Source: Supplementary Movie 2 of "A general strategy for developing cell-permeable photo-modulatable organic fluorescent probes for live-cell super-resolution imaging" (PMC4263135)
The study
The authors build small organic fluorescent probes for single-molecule localization microscopy in live cells. Each joins a cell-penetrating peptide, (rR)3R2, to a recognition unit and a dye, and they compare dyes.

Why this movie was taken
It tests one dye, rhodamine B (RhB), in live BSC-1 cells (African green monkey kidney). The cells were incubated with RhB-labelled probe 2 (15 μM, 30 min); its recognition unit is Lifeact, a 17-amino-acid peptide chosen to bind F-actin. The single grey channel is RhB fluorescence; brighter means more signal. The single-molecule imaging was done on a laboratory-built TIRF microscope with an EMCCD camera; excitation here was 561 nm at 0.165 kW/cm². There is one panel, 256 by 256 pixels, apparently raw camera frames rather than a reconstruction. It has 500 frames at 100 Hz, so about 5 s. Scale bar 10 μm. No clock or structure labels are printed.

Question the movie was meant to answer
How does the RhB signal behave from frame to frame in live cells under this illumination, and is it suitable for single-molecule localization imaging?

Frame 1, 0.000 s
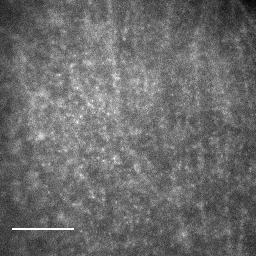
The basal part of one or more living BSC-1 cells fills this roughly 40 μm field, where flat kidney epithelial cells normally carry a cortical actin meshwork and bundled stress fibres that anchor at adhesions. The (rR)3R2 peptide carries probe 2 into the cell and Lifeact docks it on F-actin. In other work Lifeact binds weakly and unbinds within a second or less, so bound and free probe exchange continually. Rhodamine dyes can also drop into dark states and recover, or bleach for good. Localization needs most RhB molecules dark or absent at any instant, with the remainder held still long enough to give isolated spots within one 10 ms exposure.

At this first exposure the RhB population is far from that sparse state: signal is nearly continuous across the cell, and the small bright puncta barely rise above it, so many molecules are probably emitting at once, with freely diffusing probe adding blur. Faint, roughly parallel streaks along the cell may be stress fibres, but no filament is clearly resolved. The broader bright patches could be actin-rich sites or probe trapped in endosomes, a common fate of arginine-rich peptides. A single frame cannot separate blinking, binding and camera noise; the following frames should.

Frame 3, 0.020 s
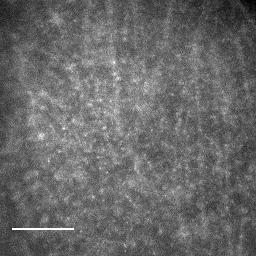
The actin scaffold and the accumulated probe hold still over these 20 ms, while the fine emission on top of them is only partly renewed. The broad patches, including the bright one on the left side of the cell, persist through all three exposures, as do the faint lengthwise streaks. Each therefore probably holds many RhB molecules, so losing a few hardly shows. The central streak keeps its place while different puncta stand out along it, which modestly strengthens the stress-fibre reading.

Most of the small puncta that rise clearly above their surroundings are still detectable at the same point in the next exposure, and more than half are after 20 ms, though usually dimmer. Camera noise would not repeat like this, so many are probably probe docked on actin for tens of milliseconds, well within the sub-second exchange of Lifeact reported in other work (PMC7842966). The sites lost within one exposure may be RhB entering a dark state, very brief encounters with actin, or noise. Free probe of this size would probably travel about a micrometre in 10 ms and blur into haze. That haze has not visibly thinned, so emitters still overlap too heavily for clean localization.

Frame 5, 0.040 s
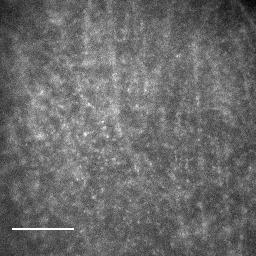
Probe 2 keeps decorating a fixed actin framework while its emitters are exchanged gradually, some within one exposure and others over several. Several faint parallel streaks, in the upper part of the cell and to the right of centre, recur in the same places and are somewhat easier to see now. Molecules sampling the same bundles repeatedly would do this, so the stress-fibre reading gains a little support.

Two small spots below the cell centre hold position through all three exposures, one of them at the end of a short streak. Probe there is probably docked for at least 20 ms, or successive molecules are using one site. Elsewhere a cluster of puncta near the cell centre stands out only in the latest exposure, fitting new binding or RhB recovery, though noise could contribute.

The core of the left patch flared at 0.030 s and then dimmed, so fewer emitters may dominate it than I suggested earlier. The haze has not visibly thinned, and bleaching or sparse blinking cannot be claimed yet.

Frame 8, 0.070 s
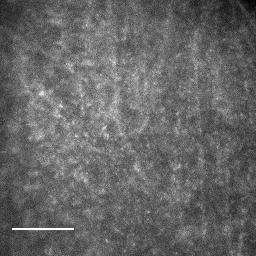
Probe 2 continues to sample actin that stays put, and a thin oblique bundle just left of the cell centre probably comes briefly into view because several RhB molecules emit along it. Puncta and short dashes lie on roughly this line at 0.040 and 0.050 s. At 0.060 s they join into a faint line about 5 µm long that meets the central streak, and by 0.070 s it is almost lost. Dye blinking, bleaching or unbinding explains this more simply than actin disassembly, which would rarely clear such a length in 10 ms, though chance alignment in noise remains possible.

Part of the central cluster that newly stood out at 0.040 s keeps its place through 0.070 s, which favours docked or trapped probe over noise. The two accumulations on the left side of the cell change independently: the patch that flared at 0.030 s has kept dimming, while a second one, about 7 µm further up that side, brightens to its strongest at 0.070 s. A change in illumination would move both together, so each probably gains and loses its own emitters by binding, dark states or bleaching. The haze persists, so emitters remain too crowded for clean localization.

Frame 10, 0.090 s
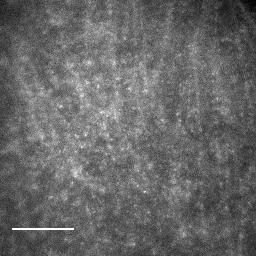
RhB gives its clearest candidate so far for a single docked molecule. A sharp spot below the cell centre is absent at 0.070 s, then sits at the same point at 0.080 and 0.090 s. Recurrence in one place argues against camera noise and fits probe binding a fixed site or RhB recovering from a dark state, though these two exposures cannot tell which.

Left of centre, a close pair of puncta and a lone punctum nearer the left side hold position through all three exposures, so these sites too emit for at least 20 ms, by one bound molecule or by successive ones. The upper of the two left-side accumulations, strongest at 0.070 s, falls to less than half of that by 0.090 s. The lower one stays dim, and another patch, lower in the cell and nearer its midline, flares instead. Local clusters of probe therefore brighten and fade on separate schedules within tens of milliseconds, whether by fluctuating emission or by probe arriving and leaving. The central streak breaks into a granular cluster without its actin necessarily changing. Haze remains heavy, so such clean spots are rare.

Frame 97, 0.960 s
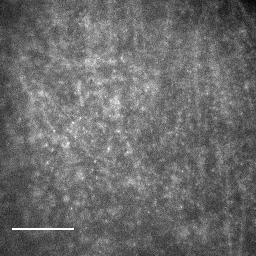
Over nearly a second, probe 2 has kept reporting an actin framework that now shows as linear bundles, giving the stress-fibre reading its best support so far. From 0.89 s an oblique bundle, running roughly 10 µm from the central streak toward the lower part of the cell, reappears as different fragments on one line. A transverse band above the centre and straight fibres at the right edge also recur. Different molecules probably sample each fixed bundle in turn.

One site just below and left of the cell centre emits in most exposures from 0.870 to 0.960 s but is lost at 0.890 s. A docked probe blinking, or successive probes at one site, would do this; the sharp spot of 0.090 s is gone.

The patch that flared at 0.090 s is now much weaker, so its probe did not stay there and emitting: bleaching, departure or movement could each contribute. The upper left accumulation is bright again, so its dimming at 0.090 s was reversible. Haze still crowds the cell, though single spots are somewhat easier to isolate, without clear overall bleaching.

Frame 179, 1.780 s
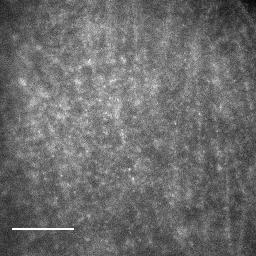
Single molecules of probe 2 now show clearer on-off behaviour against an actin framework that keeps its layout. A sharp spot below the cell centre emits at 1.690 s, is dark or nearly so from 1.700 to 1.720 s, then returns at 1.730 s and holds the same point to 1.780 s. A docked RhB entering and leaving a dark state fits well, as does a second probe binding the same site; the gap argues against a fixed camera defect. A second spot about 1.5 µm away appears only from 1.770 s, so neighbouring sites switch separately. Another spot, well right of centre, recurs in place over the last 40 ms, so some emitters last several exposures.

The sharpest spots of 0.960 s have gone, including the site just below and left of centre, through unbinding, dark states or bleaching. By contrast, the bright site on the transverse band endures, probably a cluster or trapped probe. The central streak fragments differently between exposures, while the right-edge fibres stay put. Haze remains, without clear overall bleaching, so isolated emitters are still a minority.

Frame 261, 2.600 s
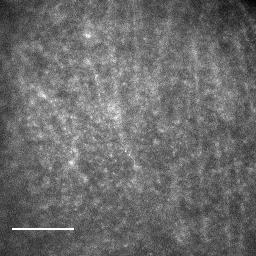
Probe 2 now traces the oblique actin bundle below the central streak more completely than before. Between 2.510 and 2.600 s RhB emits from changing points along this one path: a compact spot near its lower end at 2.560 and 2.570 s, a nearly continuous line at 2.590 s, then a short chain of puncta at 2.600 s. Fluctuating dyes and successive probes on a stable bundle explain this better than actin remodelling within tens of milliseconds.

A site left of the bundle's lower end strengthens from 2.580 to 2.600 s, and another in the upper part of the cell appears at 2.590 s and brightens. Both probably reflect several probes docking or recovering from dark states, though a moving vesicle entering the illuminated layer is possible.

The sharp spots of 1.780 s are gone. The bright transverse-band site has lost about a quarter of its excess signal since then but still stands out, so it probably retains a population of probe that rises and falls without emptying. The left patch and right-side fibres remain, and heavy haze still limits isolated emitters.

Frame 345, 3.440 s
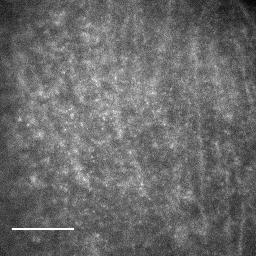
The actin framework stays in place while probe 2 reports different stretches of it, and the long, nearly parallel stress fibres in the right part of the cell are now easier to follow than at 2.600 s, including one running more than 10 µm. The oblique bundle below the central streak emits again, with puncta now reaching further toward the lower part of the cell. A short oblique streak left of it flares at 3.360 s and returns in several later exposures, probably another bundle sampled by successive probes.

A site just above the cell centre emits in most exposures from 3.350 to 3.420 s. Another, below and left of centre, is on at 3.400 s, lost at 3.410 s, and back at 3.420 and 3.430 s. RhB blinking and rebinding both remain possible.

The two accumulations that strengthened at 2.600 s are gone, whereas one near the lower left has appeared and lasts from 3.350 to 3.440 s, perhaps vesicle-trapped probe. The left patch has faded again by 3.440 s. Haze still dominates, with no clear overall bleaching.

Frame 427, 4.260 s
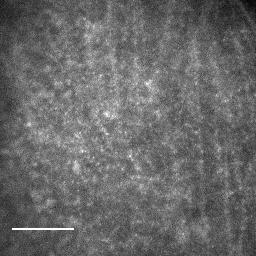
Probe 2 now outlines a single thin actin structure just left of the cell centre, about 3 µm long. From 4.200 s RhB emits at both of its ends; at 4.230 and 4.240 s the stretch between them joins into a line, and by 4.260 s only the lower end is left. That end also emitted at 4.170 and 4.190 s, so successive emitters on a stable filament or thin bundle explain this better than rapid actin assembly.

Two nearby sites switch separately. One emits from 4.180 s, weakens at 4.230 s and is lost by 4.240 s; the other holds one position from 4.220 to 4.260 s. Independent timing fits individual docked probes, though unbinding, bleaching and dark states look alike here.

The accumulation near the lower left has largely gone, while one above and right of centre sharpens from 4.240 s. The right-side fibres persist. RhB does give localizable spots, but heavy haze remains and overall bleaching is still unclear.

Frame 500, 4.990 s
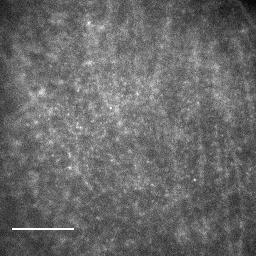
RhB ends the movie still switching on a stationary actin scaffold, with repeat emission from single sites. Below and left of the cell centre, one spot holds its position from 4.900 to 4.940 s and is lost by 4.960 s, while a neighbour under 2 µm away is on at 4.920 and 4.930 s, lost at 4.940 s and back at 4.970 s. Higher up, a close pair emits at 4.930 and 4.940 s, weakens, then returns from 4.970 to 4.990 s. Dark-state recovery or rebinding at the same site could each do this. The two sharpest spots at 4.990 s appear only there, so noise remains possible.

The accumulation above and right of centre has faded, while others in the upper left last tens of milliseconds, probably clustered or trapped probe. The right-side fibres persist.

RhB therefore yields localizable spots, but after 5 s haze still hides many of them. The cell is only about 5% dimmer than at the start, so net bleaching is slight at most; replacement from unbound probe may help keep it so.

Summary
Probe 2 enters living BSC-1 cells through its (rR)3R2 peptide, and Lifeact probably docks it on F-actin, so RhB marks whatever actin lies near the coverslip. The actin layout barely moves over 5 s while its emitters keep changing. From the first exposures small puncta flicker over heavy haze, yet many already last 20–30 ms. By 0.96 s linear bundles, probably stress fibres, reappear as different fragments on fixed paths. The oblique bundle fills in at 2.59 s, a thin 3 µm structure joins up at 4.23–4.24 s, and the long right-side fibres stay in place throughout. Single sites switch off and return (1.690–1.730, 3.400–3.430 and 4.920–4.970 s).

Local fluctuation has two paces. Part is lost within about 25 ms, fitting RhB dark states or brief contacts; the rest fades over roughly 0.3 s, the range expected if Lifeact exchanges on actin in under a second, as in other work (PMC7842966). The kymograph agrees: most signal stays in place, in bands lasting from roughly 0.2 s to over 1 s, and the strongest fades after about 1.6 s and returns weakly while others turn on.

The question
The movie answers this partly. RhB signal fluctuates strongly between 10 ms exposures, and some emitters appear, vanish and return at one point, as localization needs. The cell dims by only about 5%, so localizations could keep accumulating, and the actin moves too little to blur them. The weakness is contrast: haze from free, out-of-layer or overlapping probe covers the cell at 0.000 s and still does at 4.990 s. In the companion movie of photoactivatable PA-RhB at the same power, sparser spots stand out more clearly, although cell and probe batch differ. RhB therefore looks usable but not ideal. Without photon counts, localization precision or a reconstruction, the movie cannot show the resolution reached or separate blinking from rebinding.

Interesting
Some sites rise and fall without emptying. The transverse-band site is strong from about 1.0 to 1.8 s, weaker near 2.0 s, and strong again by 4.990 s; a site on the cell's left side is bright at 0.070, 0.960, 3.350 and 4.990 s and weakest near 4.2 s. These could be actin-dense nodes, adhesions or parked endosomes. I am fairly sure of the recurrence, unsure of the identity. Co-imaging paxillin and an endosome marker, or adding latrunculin, would test it.

Signal hardly bleaches overall, whereas FITC-labelled probe 1 in its own companion movie loses about a fifth under stronger 488 nm light. Exchange with unbound probe could replenish the actin, though low bleaching of RhB would look similar; confidence is moderate to low. Photobleaching one region and following recovery, with fixed cells as a control, would distinguish them.

Accumulations come and go within fractions of a second. One near the lower left builds over about 0.1 s, peaks near 3.4 s and has mostly gone by 3.5 s; another, above and right of centre, rises at 4.24 s and fades by the end. Vesicles entering and leaving the illuminated layer, or brief actin patches, could do this; confidence is low. Two-depth imaging with a membrane or Arp2/3 marker would help.

